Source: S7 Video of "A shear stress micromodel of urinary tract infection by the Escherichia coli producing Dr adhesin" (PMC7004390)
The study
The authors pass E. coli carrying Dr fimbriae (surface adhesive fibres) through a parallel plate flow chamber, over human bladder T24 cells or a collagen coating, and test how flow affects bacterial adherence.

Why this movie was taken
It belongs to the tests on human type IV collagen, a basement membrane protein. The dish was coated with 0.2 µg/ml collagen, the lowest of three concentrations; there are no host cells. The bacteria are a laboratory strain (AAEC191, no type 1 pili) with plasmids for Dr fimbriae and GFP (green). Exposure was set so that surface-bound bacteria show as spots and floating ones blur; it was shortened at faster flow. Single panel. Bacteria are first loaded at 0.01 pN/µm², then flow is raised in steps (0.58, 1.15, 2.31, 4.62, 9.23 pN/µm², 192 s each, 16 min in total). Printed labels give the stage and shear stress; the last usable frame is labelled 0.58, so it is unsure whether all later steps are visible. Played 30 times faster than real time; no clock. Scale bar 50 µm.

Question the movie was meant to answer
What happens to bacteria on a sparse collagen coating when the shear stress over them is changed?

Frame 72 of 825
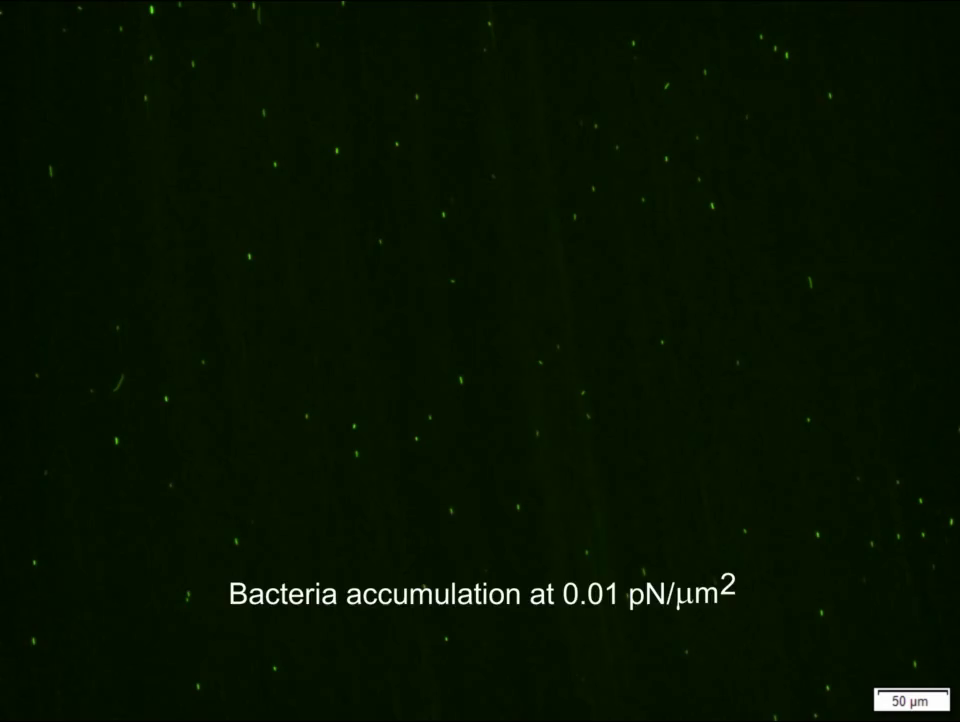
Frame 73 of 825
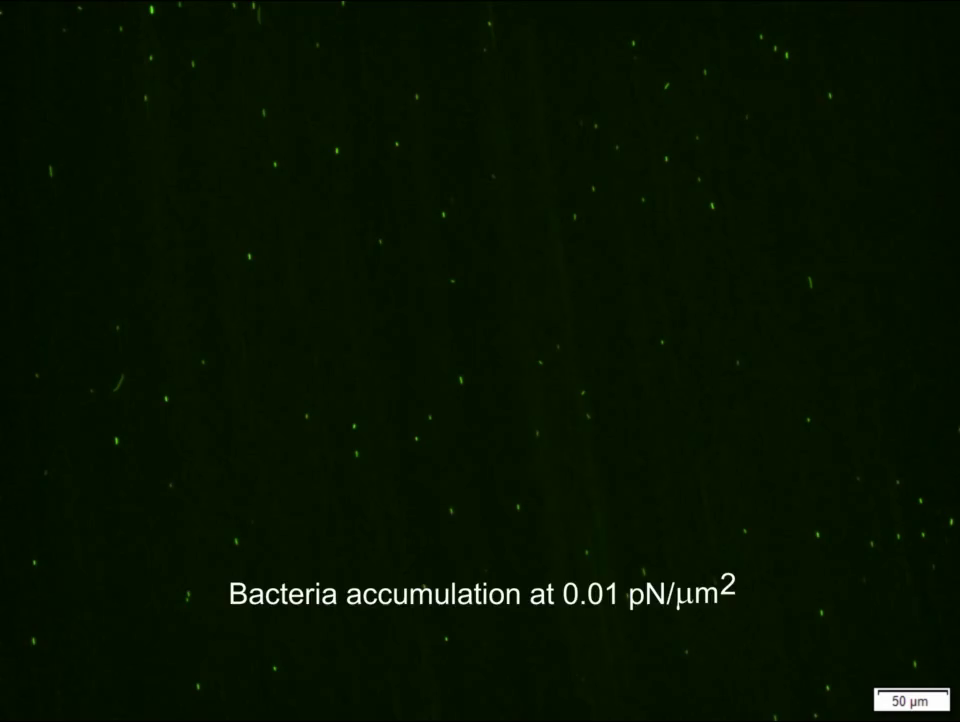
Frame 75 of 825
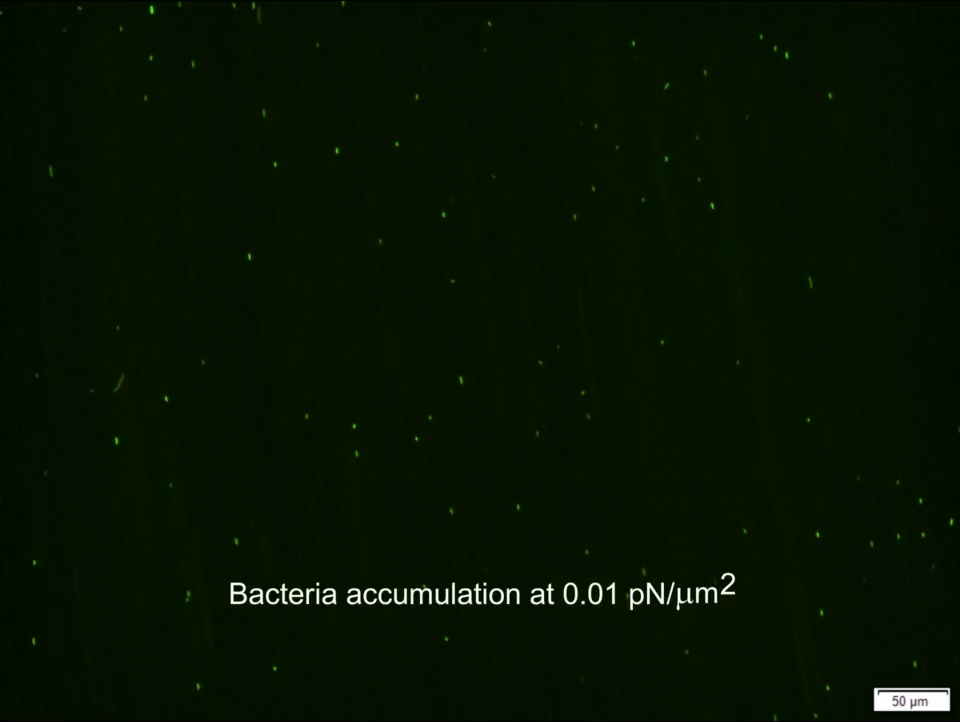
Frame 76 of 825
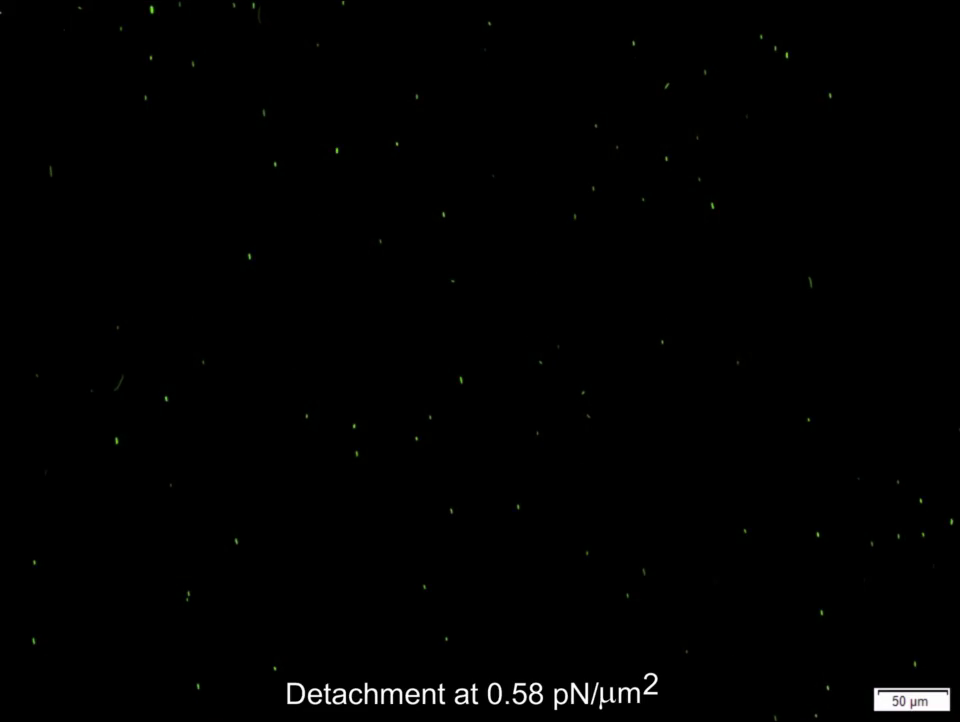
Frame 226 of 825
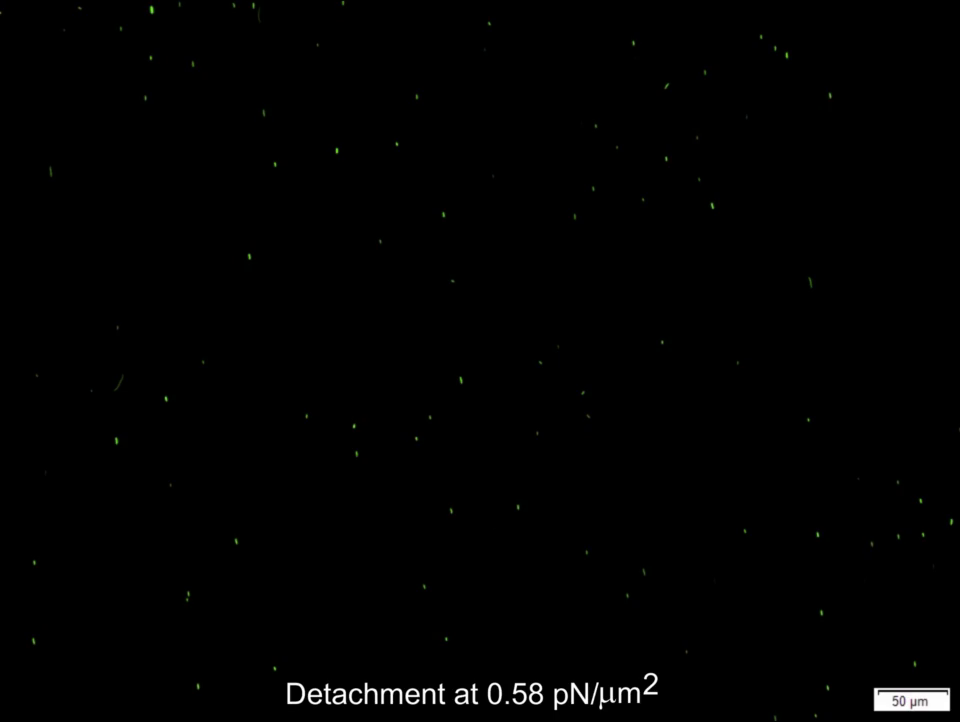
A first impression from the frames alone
Release comes in a burst just after each force increase and then nearly stops. Seen, from my counts: the three losses at 4.62 fall within about 15 seconds of the change, and at 9.23 about eight of 15 losses fall in the first 5–6 seconds. Taking 192-second steps, release in that opening at 9.23 is roughly 40 times faster than in the remainder. Established: identical cells with independent, constant-rate release would give a near-exponential decline, not a burst and plateau. Inference: cells have a broad range of holding strengths, and each step strips those below a threshold. Alternatives are strengthening under load in the survivors, through new fimbria–collagen bonds, or a brief flow overshoot when the pump is switched. A population detachment constant would hide all of these.

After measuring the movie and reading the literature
Bacteria let go mostly right after flow rises
In one movie of bacteria on sparse collagen, 13 of the 21 that lost their grip at the two strongest flows left within about 16 seconds of the rise; why is untested, and eight of those 13 vanished exactly where two recordings may have been joined.

Limits first. The cause could not be tested: there is no stress record, no drop-and-reapply of the same flow and no second collagen detachment movie. The constant-flow movie S5 was opened but not quantified.

The question is whether bacteria held by Dr fimbriae on sparse collagen let go steadily or in bursts when flow rises. I tracked about 95 spots through five steps. None was lastingly lost at 0.58, 1.15 or 2.31. At 4.62, 3 of 3 losses came within about 15 s. At 9.23, 10 of 18 came by frame 681, eight more over the next ~110 s, and none in the last ~75 s. So 13 of 21 losses fall in the first 16 s of 2 steps. The reader's counts hold; 'nearly stops' is too strong for 9.23.

Spots go dark in one kept frame and stay dark, while neighbours keep their brightness and the field barely shifts. One constant rate fits poorly (AIC 246 against 205-207), and one releasable class is intermediate (222).

Much speaks against a strong claim. Eight of the 13 early losses fall where separate recordings may have been joined. Without them 5 of 13 are early (p=0.003, window chosen afterwards), the rate ratio falls from 32 to 13, and the fits were not repeated. After the first 6 s at 9.23 the timing is not clearly non-uniform (p=0.095). The paper's own 0.2 µg/ml trace falls gradually for ~2 min at 9.23, and its average loss there is far smaller than in this movie. S3 shows no burst at 4.62.

The flow change may not be a clean step. In S4 the field snaps back at 5 of 6 label changes, holds, then moves the other way, and losses often coincide with that second move. I infer a brief halt and restart. At 2.6 s resolution the later shift shows no relaxing overshoot, but it is not a proven stress gauge, and 12 spots were already missing at the 9.23 label change.

The source plots drops and plateaus at 2 µg/ml in Fig 4C without analysing them, and assigns the 9.23 drop on host cells to host-cell shedding. The nearest mechanism paper opened, PMC4256016, simulates bond force that jumps at each step and relaxes within seconds, for another adhesin and with no detachment. What is left as new is per-cell timing in one movie.

My reading: unequal grip 45%, pump switching 28%, a recording gap 12%, strengthening 10%. Seen: early clustering of losses. Untested: why.

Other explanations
1. Pump switching (halt and restart, or jolt), ~28%. For: in S4 the field snaps back at label changes from 0.58 on (5 of 6 changes; +0.16 to +0.96 px), holds for several kept frames, then moves the other way, and the loss pulse coincides with that second move at 0.58, 2.31, 4.62 and 9.23. I infer a brief halt of flow. Against: at 9.23 in S4, 12 spots were already missing at the label change; after restart the shift is monotonic with no relaxing excess at 2.6 s resolution, as is S3 at 9.23. It is not known that the shift tracks stress, and a shorter spike would be missed. The main movie shows no snap-back, but has no soft layer to reveal one.

2. Survivors strengthen through new fimbria-collagen bonds, ~10%. For: the falling hazard. Against: survivors show no measurable creep (medians within about 0.1 px, 56 cells); nothing specific to it is seen.

3. Unrecorded gap squeezing slow losses into one interval, ~12%. For: eight losses in two join intervals. Against: 5 of the other 13 are still early.

4. Bleaching, exposure or drift: under 2%.

5. Identical cells with one constant rate: poor fit (AIC 246), with the join-interval caveat.

The remaining few per cent is a cause not considered.

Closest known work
Nearest: PMC7004390 (opened), the source. Fig 4C already plots drops followed by plateaus on collagen, without analysing them. What is left as new is only the per-cell timing in one movie at 0.2 µg/ml.

PMC4256016 (opened, passages): E. coli with type 1 fimbriae under shear stepped from 1 to 25 Pa. In simulation the force per bond jumps at each step and relaxes within seconds as more bonds form. Same: a change lasting seconds after each step. Differs: another adhesin, and no bacteria detached.

PMC3832589 (opened, passages): Lactococcus on mucin, 3-min shear steps, coverage read at the end of each step. Same: stepwise detachment assay. Differs: no timing within a step.

PMC3683016 (opened, but the word search matched nothing): its abstract reports type 1 pili extending under rising shear. PMC5491521 (abstract only): several reversible tethers give irreversible adhesion. That detachment is often fast then slow is my general knowledge, not checked. My 10 or fewer searches found no paper timing this for Dr fimbriae on collagen.

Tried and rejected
Exposure, bleaching and drift at step borders: rejected as the cause. Displacement of survivors as a force gauge on collagen: no response to any doubling, so it neither shows nor excludes an overshoot. Threshold counting: at thresholds of 60-80 it rises by about 13-17 spots at the brighter 1.15 step, so per-cell tracking was used. The first S3/S4 script returned nothing and was replaced by a check. S4 'losses' at 0.28 (24 in one transition) were mostly displacement: 2 of 872 gone within 8 px. S4 spot counts at 4.62 did not fall (822 to 838), against a large net loss there. Not done, calls used up: refitting without the join interval, and quantifying S5 as a constant-flow control.

